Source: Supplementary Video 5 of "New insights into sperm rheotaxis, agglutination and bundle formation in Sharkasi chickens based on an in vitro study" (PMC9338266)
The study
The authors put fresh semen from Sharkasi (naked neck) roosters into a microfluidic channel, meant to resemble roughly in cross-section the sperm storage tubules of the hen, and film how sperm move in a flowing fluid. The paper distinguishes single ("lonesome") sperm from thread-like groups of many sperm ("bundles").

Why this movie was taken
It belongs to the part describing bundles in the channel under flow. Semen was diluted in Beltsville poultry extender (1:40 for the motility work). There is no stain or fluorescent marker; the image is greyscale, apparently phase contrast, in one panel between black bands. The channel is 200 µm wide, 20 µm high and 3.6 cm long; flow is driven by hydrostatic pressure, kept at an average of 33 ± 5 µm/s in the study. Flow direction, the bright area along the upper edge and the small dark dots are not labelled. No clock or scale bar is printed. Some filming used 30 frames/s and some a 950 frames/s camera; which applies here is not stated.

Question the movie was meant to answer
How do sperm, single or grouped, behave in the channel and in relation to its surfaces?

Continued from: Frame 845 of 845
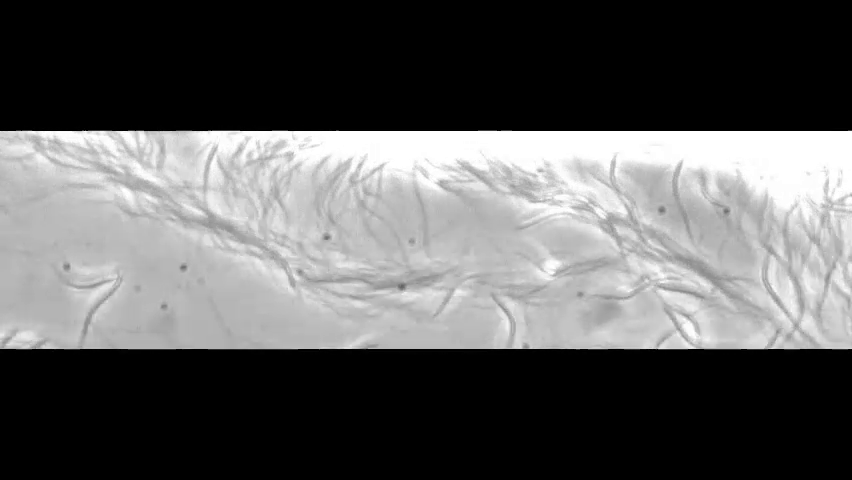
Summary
Rooster sperm form wall-associated groups whose flagella beat, while freer cells are carried through the channel. At frame 1, two cords already slant from the bright border beside a dense sperm fringe, whose heads probably face that border. By frame 9, fringe cells sweep their free ends but stay rooted, so much of their thrust probably works against tethering or crowding. Both cords keep their paths throughout while their strands pack and part. The downstream cord, named from the drift, opens by frame 151, loosens along its far half by 295 and regathers by 347. The upstream cord's tail parts around 781 and regathers by 845. Loosening is therefore reversible, probably as neighbouring beats fall in and out of register, with or without weak adhesion. From the first frames to the last, freer filaments travel in one direction, many at about 3 pixels a frame; several move sideways, crosswise to their path (1–31, 191–247, 411–453, 565–619), suggesting flow carries them. Their meetings with cords or each other are brief. One short curved cell near the upstream cord holds its place throughout.

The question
The movie answers this partly. Grouped sperm remain associated with the border and hold station as cohesive but changeable cords (frames 1, 151, 347, 619, 845). Freer filaments, mostly single cells, drift past throughout. If a held cell's thick part is the 22 µm head plus midpiece of Sharkasi sperm (PMC9640612), the drift is about 1.3 µm a frame, or 40 µm/s if 30 frames/s applies, close to the study's stated flow. Two short cells stay in place in the open channel. The steadier, by the left dot, persists even when others cross it (619–689, 845) and is probably held to the surface. The other, under the downstream cord, folds and swings back as one cell (481–511, 763–801), with a strand leading to the cord, so it is probably held from its tail side. The movie does not show how bundles form, which part is held in the cords, or whether beating, adhesion or trapping resists the flow. I saw no sustained upstream swimming, and flow direction is inferred from drift.

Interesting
First, cords loosen and repack without dispersing (295–347, 781–845), and one filament slides along a cord's underside (97–125). This could mean that beat coordination, rather than permanent glue, maintains cohesion. Other work describes a sticky coat over Sharkasi heads and tails and bundles that cling to channel walls (PMC9640612), so weak, slippery adhesion is a serious rival. I am confident of the cycling, less so of its cause. High-speed tracking of labelled flagella, with motility inhibited or medium viscosity changed, could separate coupling from adhesion.

Second, cords keep station, slanting with the apparent flow, while freer cells drift. Wall-held members may shelter or retain others in a group. Confidence is high for persistence and for the one-way drift, low for tethering as the cause. Staining nuclei to locate heads, reversing or increasing flow, and coating the walls against adhesion would test this.

Third, drifting filaments meet cords, and each other in branched clusters (619–689), yet none is seen joining permanently; several are followed across the downstream cord and beyond it (257–285). Contact alone may be insufficient for recruitment, perhaps requiring matching orientation or beat. Confidence is moderate to low because depth overlap can mimic contact. Three-dimensional tracking of sparsely labelled sperm could measure contact duration, orientation and joining.

